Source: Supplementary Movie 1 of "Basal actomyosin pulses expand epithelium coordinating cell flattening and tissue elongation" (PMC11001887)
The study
The authors film the follicle cells, the epithelium that surrounds the growing oocyte in the Drosophila egg chamber, and ask how the actomyosin network at the basal side of these cells relates to cell shape and tissue shape in late oogenesis.

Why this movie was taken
It is part of the basic description of normal tissue. A wild-type egg chamber, dissected and mounted live in culture medium, is seen in dorsal view from stage 10B to stage 12. Left panel: E-cadherin-GFP, marking cell boundaries (grey). Middle: Myosin-II regulatory light chain, Sqh, with a red fluorescent tag (grey). Right: merge, E-cadherin green and Myosin-II red. Basal Myosin-II was imaged in a plane about 1 µm inside the basal surface. A and P mark the anterior and posterior directions; text at top right of the merge is the authors' phase label. The printed clock runs from 0 to 150 min, about 2 min per frame. Scale bar 10 µm.

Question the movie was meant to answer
Do follicle cell outlines and basal Myosin-II signal change over this period, and if so how, when and where in the tissue?

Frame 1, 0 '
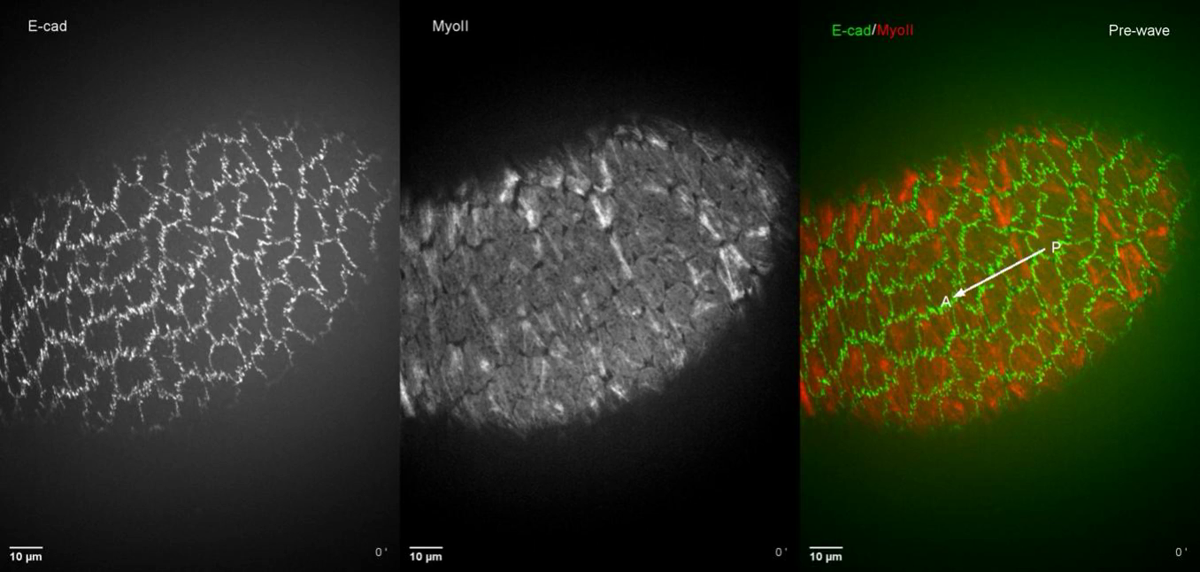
The follicle cells form a one-cell-thick epithelium around the oocyte, with their apical sides facing it and their basal sides facing out onto a basement membrane. E-cadherin joins neighbours and outlines each cell. Near the basal surface, Myosin-II works on actin bundles anchored to the matrix, and in earlier oogenesis these bundles are known to run around the egg chamber's circumference, contracting in pulses that restrain its width and favour elongation. By stages 10B to 12, nurse cells empty into the oocyte, so the epithelium must accommodate a growing, reshaping egg. The movie asks whether basal Myosin-II and cell outlines change together, and whether any change is ordered across the tissue.

At this start, which the authors label "Pre-wave", basal Myosin-II is active in a patchy way. Scattered single cells carry bright, streaked Myosin-II beside dim neighbours, and many streaks lie roughly across the anterior-posterior axis, as expected for circumferential bundles. This mosaic fits cells pulsing out of phase, though one frame cannot show pulsing. Most cells hold only a diffuse, finely textured signal, with no coherent front. The E-cadherin network is continuous but its contacts are jagged, perhaps because the junctions carry little tension or have excess length.

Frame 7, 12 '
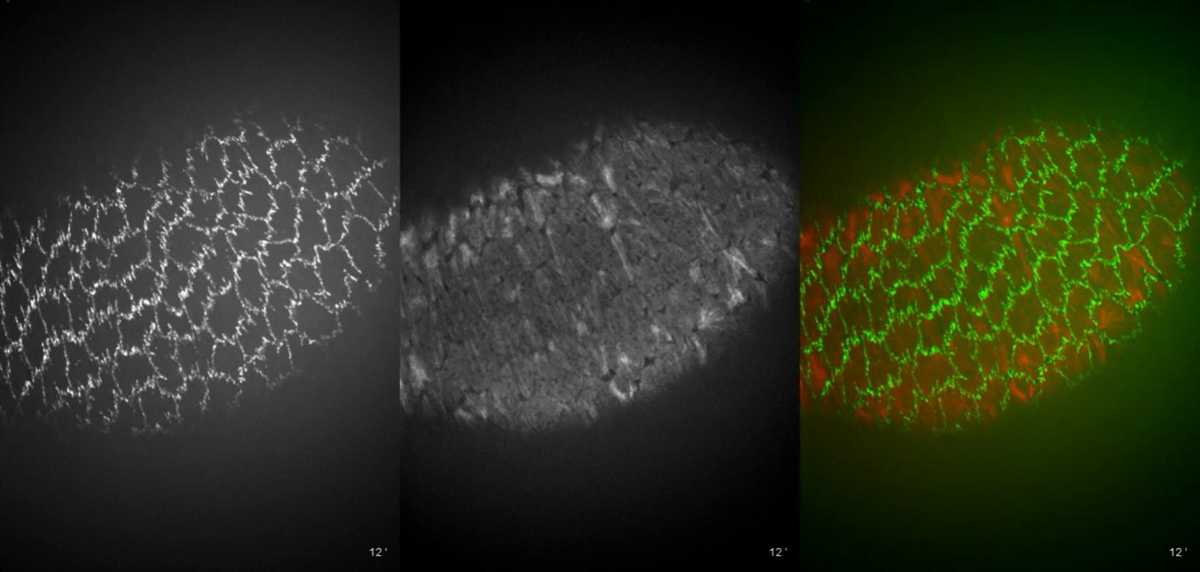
The follicle cells keep contracting individually, with no coordinated front yet. Basal Myosin-II brightens in single cells along one flank within 2 to 4 min and then fades while neighbours light up. This supports the out-of-phase pulsing that a single frame could only suggest, and roughly fits the 6 to 8 min basal cycles reported or modelled for earlier stages (PMC4759631). Not every bundle turns over this fast: a thin streak across the AP axis in the middle of the tissue lasts all 12 min, and the brightest posterior cell loses signal gradually, so some bundles are probably more stably anchored.

Overall, Myosin-II becomes weaker and its streaks lose contrast, by about a quarter in mean signal and a third in texture, and almost as much on the flank as in the centre. The E-cadherin signal stays just as crisp, so a focus shift is not the main reason. A fall this uniform could be bleaching or a display change as much as myosin leaving the basal bundles, so it should not be read as a central loss. The E-cadherin outlines stay jagged and keep their neighbours, so these scattered pulses cause no lasting, tissue-wide change in cell shape.

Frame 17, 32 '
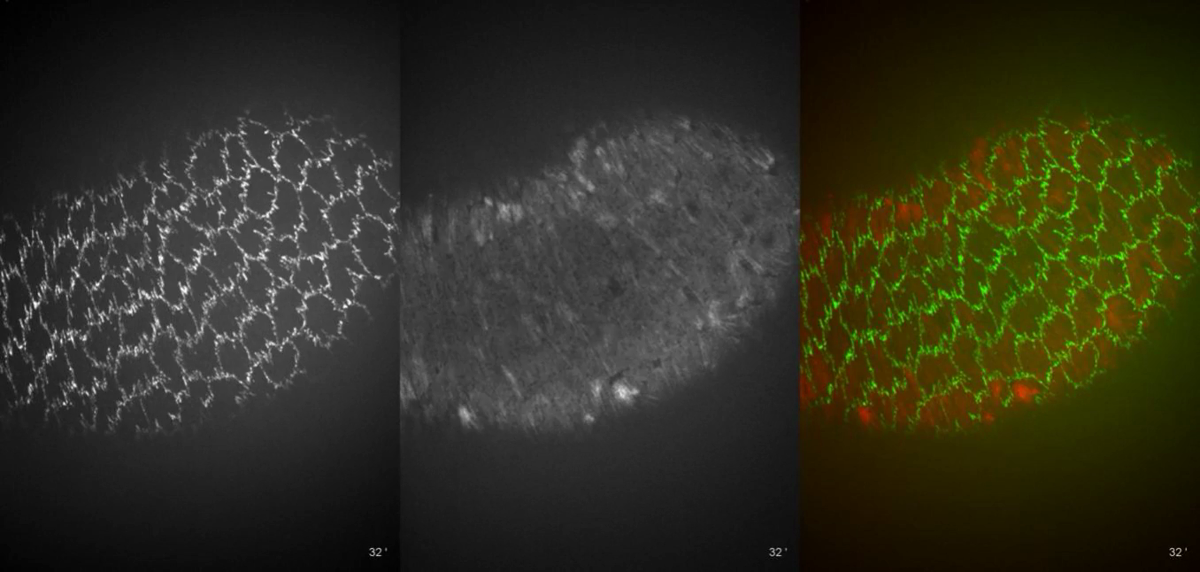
The follicle cells still contract one by one, and some now clearly contract repeatedly. On one flank, one cell flashes at 16 min, fades by 18 to 24 and is strong again from 26 to 30, a cycle of roughly 10 min. Its neighbour behaves differently: it keeps a bright basal Myosin-II patch through the whole interval and only changes the patch's shape and strength. Cycling probably reflects repeated Rho-kinase activation and relaxation, as known at earlier stages, so the neighbour may be a cell in which activation outlasts relaxation. The bursts do not spread steadily to adjacent cells, so there is still no wave.

The longer-lived bundles also turn over. The central streak is largely gone by about 26 min, and the posterior cell's fibres dwindle, so they were slow rather than permanent. Myosin-II remains lowest centrally, but the imaging plane may sit deeper in these cells where the surface curves, and a haze that also rises outside the tissue lowers contrast until about 20 min, so a real loss is uncertain.

The E-cadherin outlines stay jagged with much the same arrangement. Individual pulses thus still leave no clear lasting change in cell shape.

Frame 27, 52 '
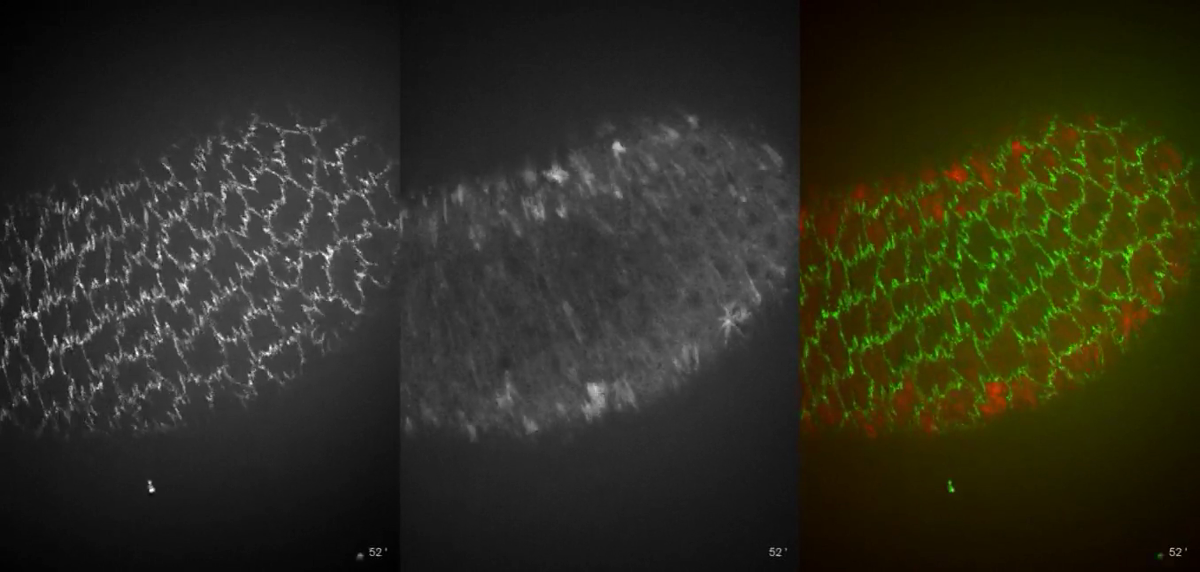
The follicle cells are entering the phase the authors label "Ruffling" at 38 min, and their contacts are folding more deeply. By 52 min the E-cadherin outlines in the middle and anterior tissue carry longer teeth, many pointing across the AP axis, parallel to the Myosin-II streaks. Bundles may tug on junctions at their ends, but active folding of the cell membrane is at least as likely: in this study's tissue with Rac1 inhibited the outlines look much less toothed, whereas teeth remain when Rho1, the main activator of myosin, is inhibited. A slightly different focal depth could exaggerate the folds. Several posterior cells keep more open, polygonal outlines, and neighbours mostly stay together, so this is contact remodelling without obvious rearrangement.

Basal Myosin-II also gathers into more compact patches. On one flank, several nearby cells brighten from 42 min and one stays bright from 46 to 52. On the other, a long-bright cell weakens between 38 and 46 min as its neighbour takes over. One posterior-flank cell, from about 34 min, shows fibres radiating like a star, suggesting contraction toward a focus rather than along parallel bundles. Activity is clustering at the flanks, but no front crosses the still-dim centre.

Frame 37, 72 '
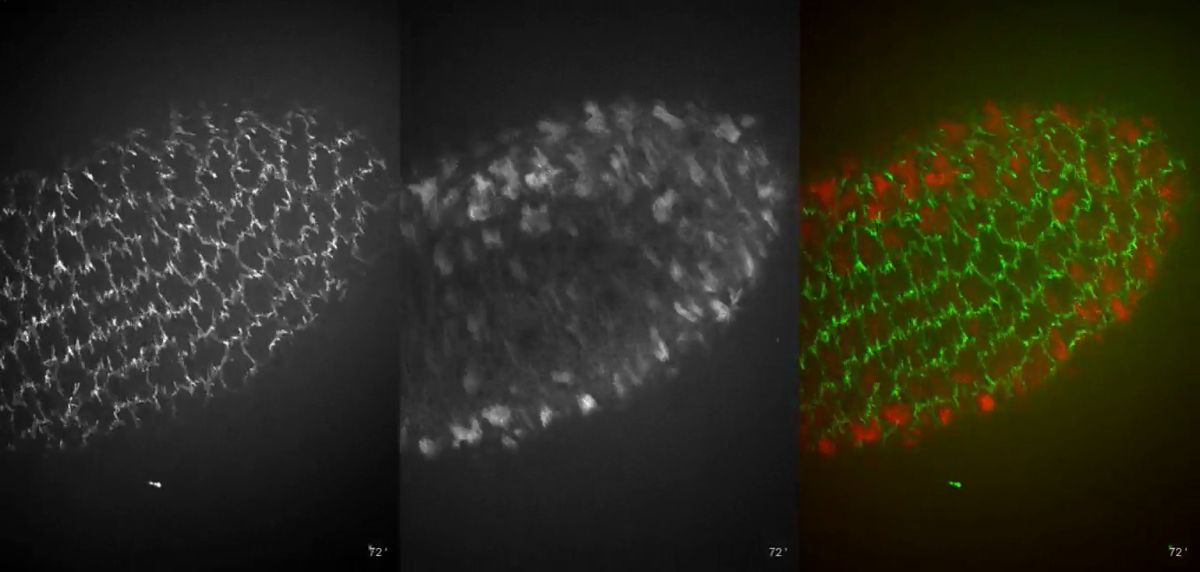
The follicle cells are now switching from scattered pulsing to regionally ordered recruitment of basal Myosin-II. By 58 min active cells line both flanks. Cells around the posterior end join over the next several minutes, and from 66 to 72 min patches appear further inward, leaving the central-anterior cells dimmest. This is the first wave-like progression, but with a ragged edge: some inner cells light up ahead of their neighbours. That mosaic argues against a focus shift alone, though surface curvature could sharpen the dim centre. Cells may share a developmental or mechanical cue, yet each responds at its own threshold.

The epithelium begins to broaden in the same interval: the visible tissue, steady until the mid-50s, widens by about a fifth at its anterior end between 56 and 72 min. The filling oocyte is probably swelling beneath it, so stretch is available as a cue, although a deeper imaging plane would also show a wider strip.

Within many cells, thin streaks give way to broad, compact Myosin-II patches, probably as some parallel bundles condense into a contracting basal meshwork. The star-shaped posterior cell keeps its radiating fibres until about 70 min, then becomes more compact.

E-cadherin contacts stay ruffled, and posterior cells that had open outlines now have more folded ones, without obvious neighbour exchange.

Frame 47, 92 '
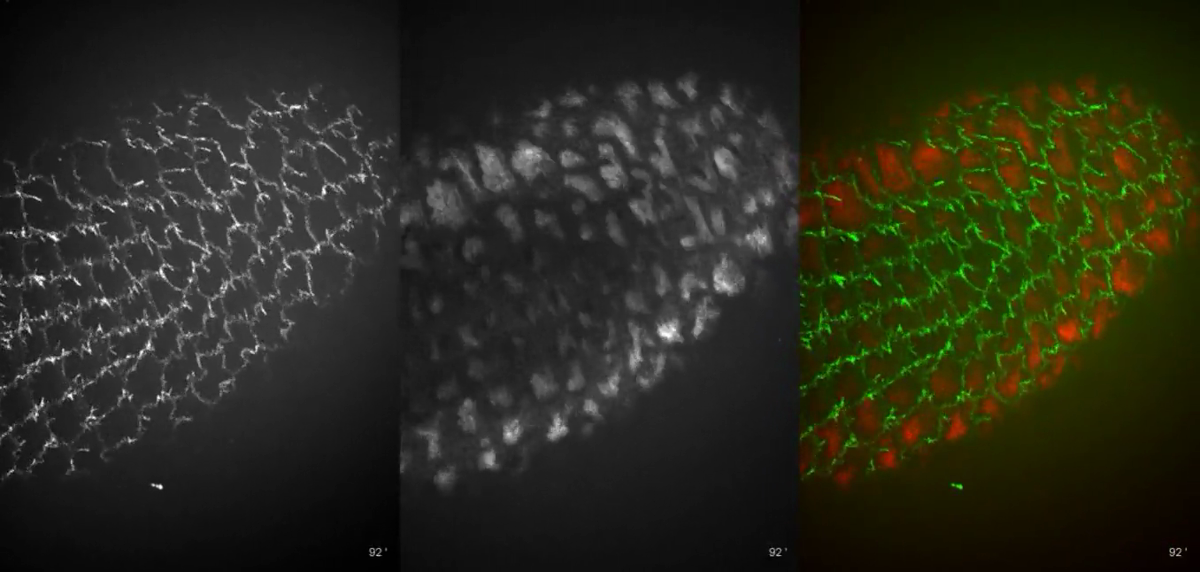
The follicle cells are moving from intermittent pulses to sustained basal Myosin-II activity, and recruitment is advancing inward. The authors' label "Increasing" at 78 min matches the rising myosin; "Spreading" at 88 more likely names the cells' own spreading, since the study describes these as cell expansion waves. Flank cells brighten first, many staying lit while their patches change shape. Individual cells that stood near the posterior rim switch on by about 80 min, and cells further in follow by about 90. From about 82 min, discrete patches, roughly one per cell, appear in the next rows inward, and by 92 dim ones dot much of the centre. Separate patches forming inside individual cells suggest each cell switches on its own contractile network, rather than myosin moving between cells.

Dark gaps now separate most patches, so the network probably condenses away from cell edges. Some posterior cells still hold elongated bundles, so this conversion is incomplete.

E-cadherin contacts straighten along one flank and toward the posterior, where outlines become larger and more open, while central and anterior contacts stay ruffled. The visible tissue keeps widening. Oocyte filling may be stretching out slack contacts, although flattening or a changed focal depth could contribute; basal contraction alone would not explain larger outlines.

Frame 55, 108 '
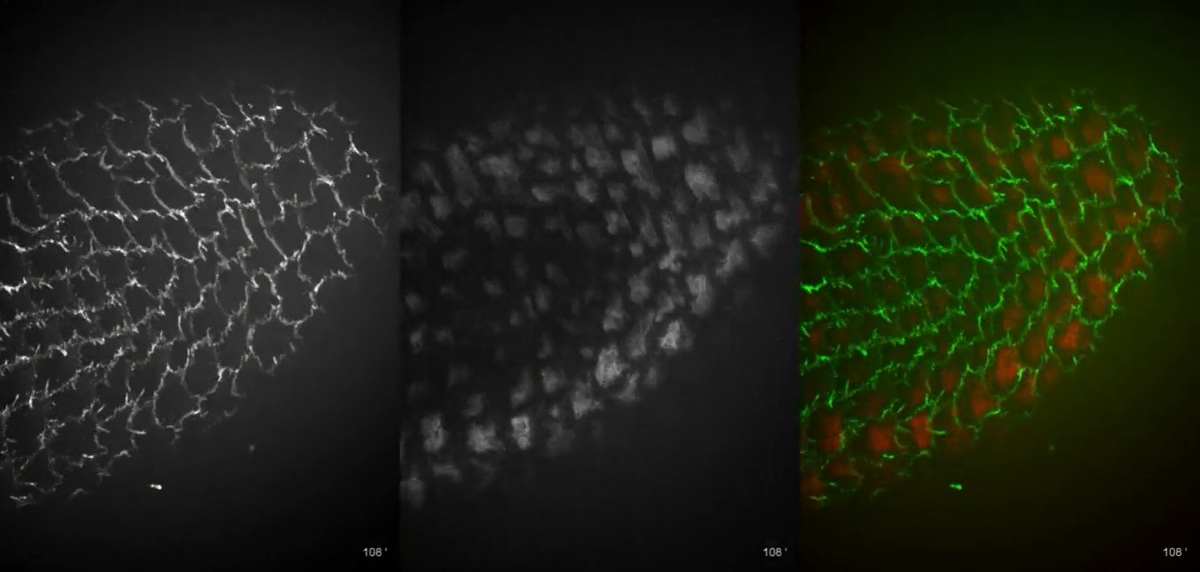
The follicle cells are now holding basal Myosin-II rather than pulsing it on and off, and the sheet itself has begun to slide. From about 92 min cells shift anteriorly by roughly 10 to 20 µm, while the posterior rim stays in place and more cells come into view around it. The filling oocyte may be lengthening, or the chamber may be rolling. Many flank and posterior cells keep a patch throughout, though each patch keeps changing shape. The lit zone thickens from the posterior and flanks by about 102 to 106 min, partly because already lit cells move in. Central-anterior cells gain little; the authors state that cells in the middle of the dorsal side do not take part in the wave. Myosin-II looks weaker at 108, but background and cells dim together within 2 min, so this is probably an imaging change rather than coordinated relaxation.

Several patches become broad, lobed and perforated, as expected of a contractile meshwork. Long streaks across the AP axis still cross some cells near one posterior flank around 98 to 102 min, then look shorter or less distinct, so parallel bundles persist beside the meshwork.

E-cadherin contacts continue to smooth, and posterior and flank outlines open further, while central-anterior contacts stay toothed. Sustained basal myosin thus coincides with larger outlines, perhaps because oocyte filling stretches the cells, although tissue flattening could also contribute.

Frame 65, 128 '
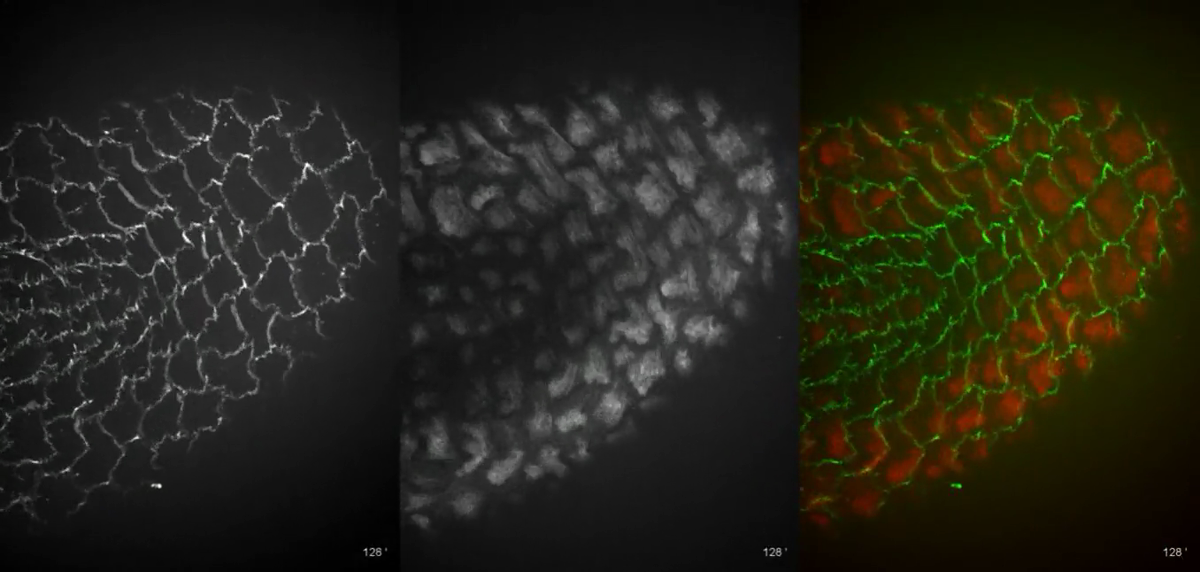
The follicle cells at the flanks and posterior now sustain basal Myosin-II almost everywhere. Signal is back by 110 min, confirming that the dimming at 108 was imaging. A few posterior-flank cells peak at 110 to 114, then even out as neighbours fill in; patches broaden and lose contrast. Patches still change shape within minutes, so the network is persistent but dynamic.

Near one flank, broad patches carry oblique parallel fibres through 122 to 128, so fibres and meshwork coexist, perhaps as stretched networks realign.

The main movement is of the cells. The sheet keeps sliding anteriorly, by roughly another 10 to 18 µm, and large-outlined, myosin-rich cells enter from the flanks and posterior. Central-anterior cells do not switch on; they keep small, faint patches and toothed contacts and are squeezed together, one group of them losing about a sixth of the area it covers. The inward shift of the lit zone is therefore largely cells moving in and crowding the centre, not new recruitment. Myosin-rich cells that flatten may do the pushing, or the central cells may contract or fold on their own; in other work, roof cells of the dorsal appendage patches constrict their apices at stage 11 while lateral cells move toward the dorsal midline (PMC7534437). Surface curvature may sharpen the contrast.

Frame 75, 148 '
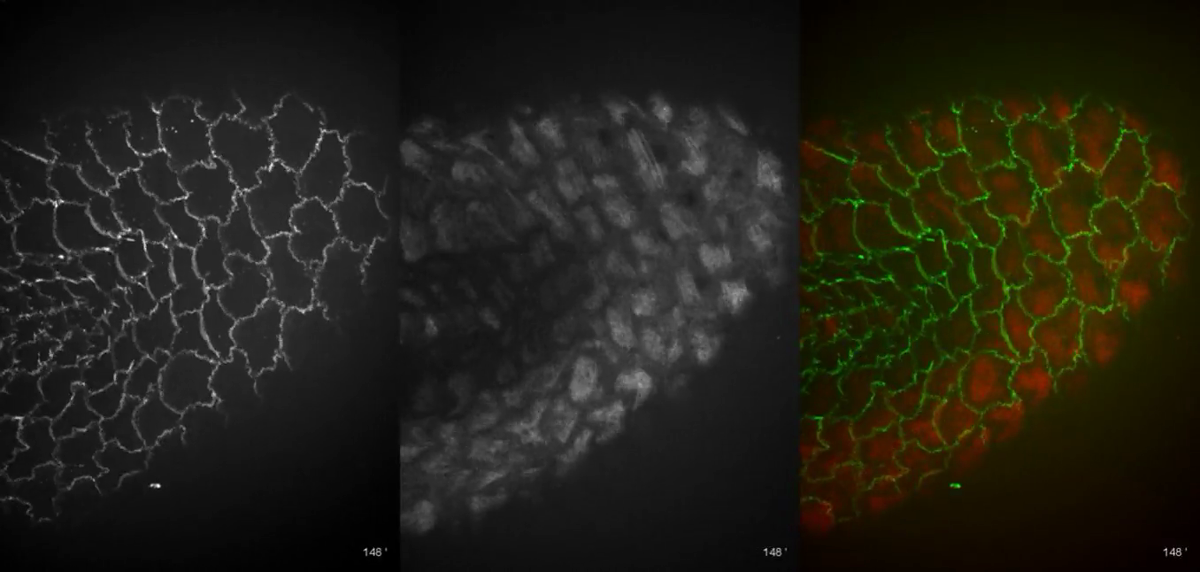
The posterior and flank follicle cells now spread their basal Myosin-II more evenly, rather than holding it in dense clumps. Patches lose contrast gradually across this interval and the gaps between them fill with fainter signal, perhaps because the meshwork loosens as the basal surface is stretched. Bleaching, haze or a focus shift could also explain this, so it is not clear evidence of myosin loss.

Local contraction continues. One posterior-flank cell narrows its myosin into a bright spindle by 138 min, then broadens and dims by 144. On the opposite flank, a cell keeps long parallel fibres, mostly across the AP axis, from 138 to 148, which again fits fibres aligning under tension.

E-cadherin outlines become rounder and more open at the posterior and along both flanks, with fine serrations replacing many deep folds; cells in the posterior zone now outline about 200 µm² or more, roughly twice the area of cells there at the start, though many have only recently come into view. The toothed, myosin-poor region shrinks toward the anterior centre because its cells keep sliding anteriorly and packing closer, not because they expand. Some cells at its edge, lit at 110 to 120 min, are dim and narrow as they join it. Stretch may thus explain the flanks and posterior, but the centre is being compressed or is contracting.

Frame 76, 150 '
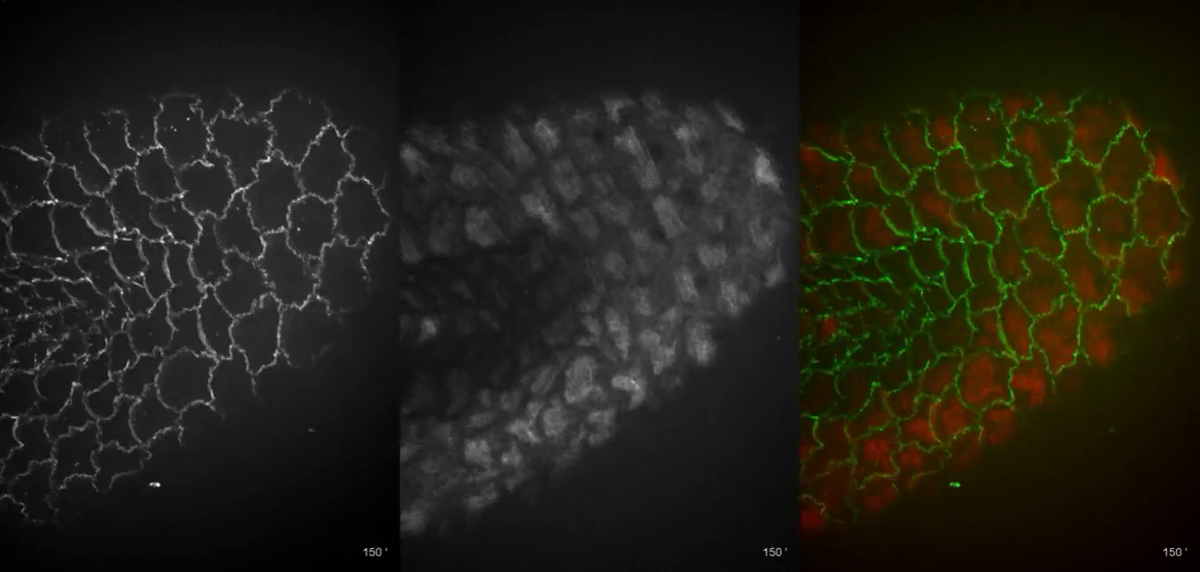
The follicle cells keep remodelling their basal Myosin-II individually within the activated zone. In these last 2 min, the cell at the posterior tip concentrates its signal into a brighter, narrower patch, while two nearby posterior-flank cells dim. Another posterior-flank cell tightens its patch into a crescent, and the long parallel fibres on the opposite flank become less distinct. Such brief changes fit continuing network turnover, although slight focus differences could contribute. E-cadherin outlines barely change.

The movie ends with regional order but not uniformity. Scattered pulses gave way to sustained Myosin-II that appeared first along the flanks, then around the posterior, and reached further rows cell by cell, while the central-anterior cells were never held on. Contacts ruffled before this, then smoothed as flank and posterior outlines enlarged, and the sheet slid anteriorly so that the central cells became crowded. Cells thus probably keep local contractile control within regions that respond differently to a shared cue such as oocyte filling. Without perturbation, this movie cannot show whether myosin drives the shape change or responds to it.

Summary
The follicle cells form an epithelium around the oocyte, coupled by E-cadherin junctions and anchored basally to a matrix on which Myosin-II contracts actin. From 0 to about 50 min, single cells hold or cycle basal Myosin-II out of step, mostly as streaks across the AP axis, and outlines keep much the same arrangement. Junctions ruffle more deeply from about 38 min. By 58 min active cells line both flanks, cells around the posterior end follow, and the visible tissue starts to widen. From 66 to 92 min recruitment moves inward cell by cell, as streaks give way to separate patches. Flank and posterior cells then hold Myosin-II while its pattern keeps changing; fibres coexist with meshwork. Their outlines smooth and enlarge. From about 92 min the sheet also slides anteriorly, by some 30 to 45 µm by the end, bringing new cells into view at the posterior, while the central-anterior cells stay Myosin-poor and toothed and pack closer. Patches lose contrast after about 110 min, perhaps through stretch, bleaching or focus. Oocyte filling is a plausible shared cue, but the movie does not measure it.

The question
Yes, both change. The movie answers when and where fairly clearly, but the link between them only partly. Myosin-II is scattered at 0 and 32 min, patchy along the flanks and posterior with faint central signal at 92, and sustained there at 128. Until about 92 min the progression is a ragged, cell-by-cell recruitment; later inward shifts of the lit zone are largely cells sliding in. The central-anterior cells are not held on, in line with the authors' statement that middle dorsal cells do not take part in the wave. E-cadherin outlines ruffle first, then become smoother and larger in the flanks and posterior (92, 128, 150), where cell area roughly doubles. Surface curvature, focus, bleaching and cells entering the view limit comparisons, and one unperturbed egg chamber cannot establish cause.

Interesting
1. The dorsal-anterior cells are small and crowded at 128 and 150 min; a tracked group covers about 30% less area at 144 min than at 96. They may include dorsal appendage-forming cells, whose roof cells constrict apically at stage 11 while lateral cells move toward the midline (PMC7534437); EGFR-dependent fate could keep them out of the wave. Location and crowding: confident; identity: speculative. Test: image Broad as a fate marker with Sqh, and alter EGFR signalling in clones.

2. Myosin-II patches occupy only the middle of each E-cadherin outline at 92 min, and outlines later enlarge. E-cadherin is also present basally in these cells (PMC5399299), and here its jagged lines fall in the dark gaps between neighbours' basal Myosin-II, so the outlines probably report the basal side: cells enlarge there while a medial network is active. In the study's Rho1-inhibited tissue some cells still enlarge, so strong Rho1-driven contraction is probably not required. Fairly sure of the geometry, unsure of the cause. Test: 3D membrane imaging of basal and apical areas, with basal optogenetic Rho activation or inhibition.

3. Some cells carry parallel fibres at 128 min while neighbours carry meshwork, possibly reflecting local tension. Fairly sure of the coexistence, unsure of cause. Test: laser-cut both network types, and compare recoil and matrix adhesions.

